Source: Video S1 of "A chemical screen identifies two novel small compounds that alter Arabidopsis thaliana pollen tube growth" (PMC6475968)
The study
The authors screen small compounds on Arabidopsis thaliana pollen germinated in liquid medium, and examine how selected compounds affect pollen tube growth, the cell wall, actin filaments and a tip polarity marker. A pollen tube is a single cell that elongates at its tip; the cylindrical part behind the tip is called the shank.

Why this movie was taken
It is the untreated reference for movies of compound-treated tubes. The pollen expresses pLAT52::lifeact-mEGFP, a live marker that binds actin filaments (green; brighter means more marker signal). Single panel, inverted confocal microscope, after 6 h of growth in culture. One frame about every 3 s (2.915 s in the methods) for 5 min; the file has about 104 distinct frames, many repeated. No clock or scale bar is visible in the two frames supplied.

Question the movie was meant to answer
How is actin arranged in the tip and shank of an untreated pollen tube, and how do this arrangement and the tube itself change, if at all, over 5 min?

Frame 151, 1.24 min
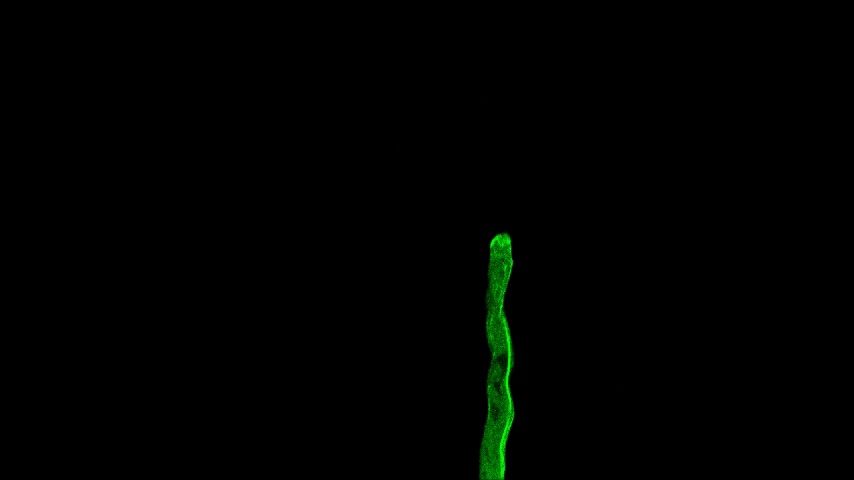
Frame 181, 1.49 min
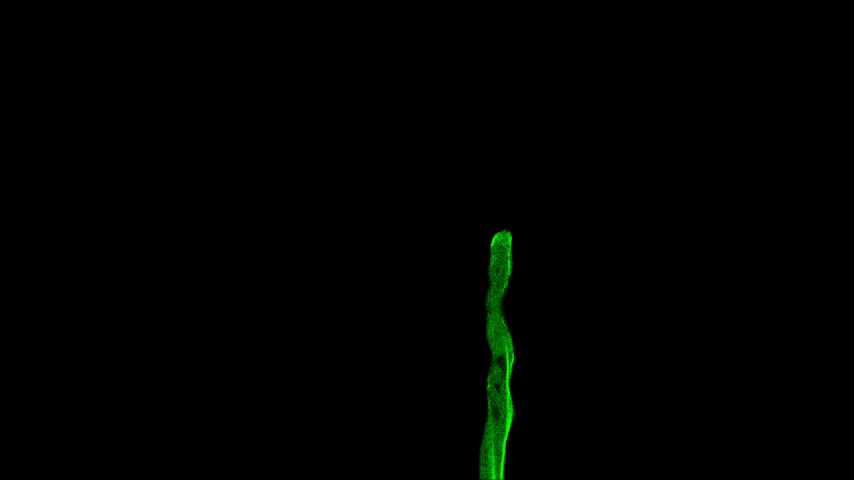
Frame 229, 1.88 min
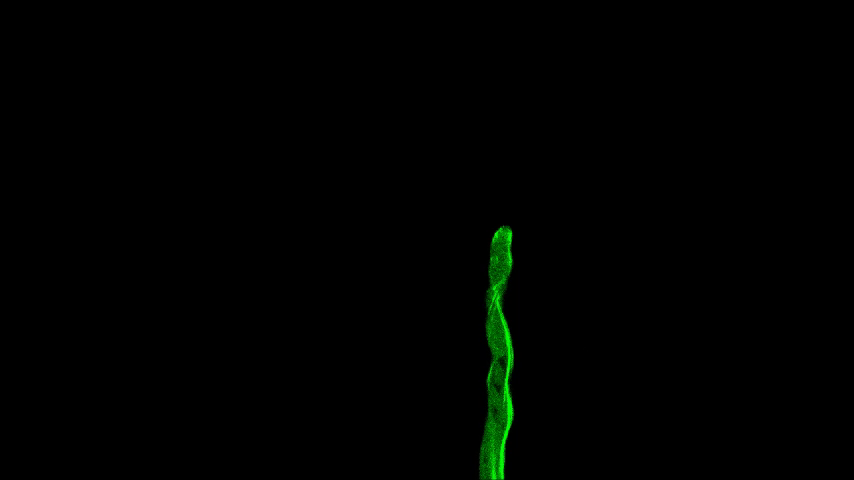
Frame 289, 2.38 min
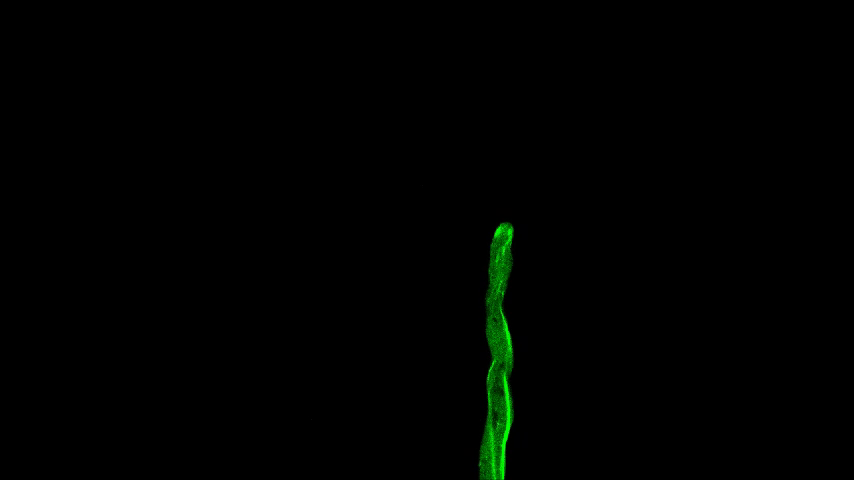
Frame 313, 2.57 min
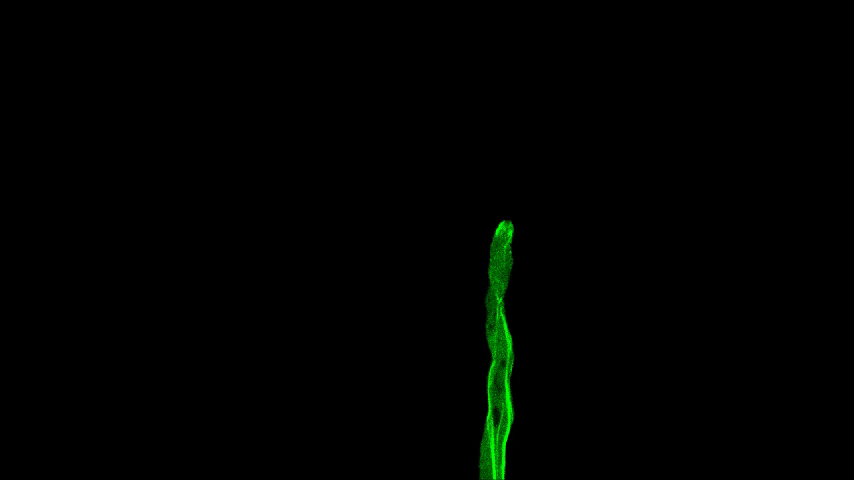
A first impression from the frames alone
The densest fringe patch stays for over a minute on the flank that is giving up expansion. Seen: from about 0.85 to 2.71 min almost every sampled frame has a dense lifeact patch on the same shoulder, the one opposite the thick side cable. Over the same interval that shoulder slants and steps inward, while the other flank keeps advancing nearly straight. After about 2.85 min the dome is narrower and the patch gives way to a broader band or cap. My notes stressed switching within seconds, but this slower bias sits underneath it. Established: fringe actin helps direct secretory vesicles to the growth site, so the simple expectation is more expansion beside more actin. Inference: here dense actin may mark or impose a boundary where secretion stops, shrinking the growth zone from one side. It could also simply be actin left behind on wall that has already stopped expanding.

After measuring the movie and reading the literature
Tip actin is denser on the slower-growing side
In one untreated pollen tube, the actin band behind the tip stays denser for two minutes on the side of the tip that is advancing more slowly, but whether the actin does anything to growth or just flanks a growth point that has shifted sideways cannot be told from this movie.

A pollen tube grows at a small dome flanked by a collar of cortical actin. The reader saw that the collar stays denser on one shoulder for about two minutes, and that this shoulder expands less.

In this one tube that is so. The left shoulder is brighter in 39 of 41 distinct frames from 0.84 to 2.85 min, against 29 of 61 outside. The left wall advances 0.5-0.65 px per 12 s and the right 1.1-1.4 px; the left slows rather than stops. Drift, bleaching and saturation do not account for it. Denser actin and faster growth lie on opposite sides in 38 of 41 paired frames inside the window but only 34 of 57 outside. At about 3 min actin is still slightly left while the left grows faster, and after 4.4 min it is left with even growth. So this is one episode, not a rule. Over the movie r is -0.63, inside the window only -0.17, and the traces decorrelate in about 30 s.

The cause cannot be told. Actin normally flanks the growth pole, so a pole that moves right should leave more actin high on the left. Measured around the growth pole, the correlation falls to -0.23 and the window excess comes within chance; rotating by time-shifted poles does not do this. But the pole comes from the same displacements as the growth bias, so the test is partly circular. With an axis taken from dome shape alone, r stays at -0.51 and the excess remains, so dome tilt by itself is not enough. I hold the shifted pole at about even odds.

Dense actin as the agent that stops expansion is not shown. Of three changes of side, actin is clearly first in one, about together in one and later in one. Actin left on finished wall fits poorly, since the patch moves at 9.0 px/min with a tip at 9.3, with brief plateaus. The dome narrows from about 19 to 13.5 px; edges give no sign of leaving focus, but a single plane cannot settle that.

The one other growing tube, treated with Disruptol-B, has the opposite sign in 55 of 56 frames, so it does not repeat.

The source passages and figures read describe a normal, dynamic fringe in controls. The nearest paper opened is on REN4, whose absence predicts the new growth side. A review says actin changes in guided turning remain to be documented; Qu 2017 on turning could not be read. What may be new is a one-tube measurement. More tubes, z-stacks and a secretion marker are needed.

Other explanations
1) One collar arm truly thickens and limits expansion there (the reader's boundary idea): about 0.2. For: bias survives the dome-midline frame, and 2.2-2.85 min in both frames. Against: order of side changes is not consistent, 1 of 3 actin first clearly (4.26 vs 4.85 min), 1 about together (0.64 vs 0.69), 1 actin later (3.17 vs 2.92); inside-window r=-0.17; a growth-frame left excess persists at 2.85-3.4 min (0.072) when the left grows faster and at 4.4-4.85 min (0.094) when growth is even; opposite sign in Disruptol-B.
2) Actin left on wall that has stopped: about 0.1. Against: patch advances at 9.0 px/min with tip at 9.3, median 8.9 px behind the apex (search window follows the tip, which favours this); the wall slows rather than stops. For: short plateaus near y=231 at about 2.1-2.4 min.
3) Actin gathers first and growth follows on that side: about 0.1. For: r up to 0.49 with actin leading by 83 s, and left growth returns after the patch; Disruptol-B, 55 of 56 frames same side. Against: one slow cycle gives such lobes, and r is also positive in the other lag direction.
4) Out-of-plane tilt or section geometry: about 0.1 as main cause. Edge sharpness gives no sign of it; one plane cannot exclude it.
5) Drift, bleaching, saturation, repeated frames: excluded.

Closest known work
Nearest opened: PMC6030205 (REN4). In reorienting Arabidopsis pollen tubes the membrane region lacking REN4 predicts the new growth direction; the collar domain carries a cortical actin ring. Same: a lateral/collar component sits away from the growing side. Differs: REN4, not actin, and the exclusion comes first.
PMC7744591 (opened): review of apical and subapical actin; states that how actin reorganises during turning toward female signals remains to be documented, and cites Qu 2017.
PMC5698331 (opened): active ROP1 shifts to the new side before turning; marks the growing side, no actin asymmetry in passages read.
PMC2684639 (opened): Lifeact-mEGFP fringe, few filaments ahead of it in lily. PMC4892729 (opened): dense cortical apical actin, no turning in passages read. PMC6258422, PMC6321563 (opened): cite Qu 2017 on turning. PMC4287052: no match for turning terms.
Not readable: PMC3694707, PMC2198818. Qu et al. 2017 on apical actin and turning, the likeliest precedent, did not come up on a title search, so novelty is unsettled.
Left as possibly new: only the per-frame measurement, in one tube, of collar actin denser on the slower flank for two minutes.

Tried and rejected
Lead-lag: minimum at zero lag; detrended traces give -0.3 to -0.48 near zero and no clear lead. My first claim that tilt is the larger part, and that the bias simply swaps with growth, did not survive: the growth frame is partly circular, the independent dome-midline frame keeps r=-0.51, and outside the window the opposite-side relation holds in only 34 of 57 frames. First growth-frame run had missing values and was redone. Brightest-point test less selective: left in 34 of 41 window frames, 27 of 61 outside. Link to the opposite side cable rejected: it is brighter throughout. Positive control for the method: in Disruptol-B actin and growth are on the same side in 55 of 56 frames, r=+0.42, no circular shift as high; it used radial displacement from a fixed centre, and before 0.8 min the signs agree in 6 of 15 frames.

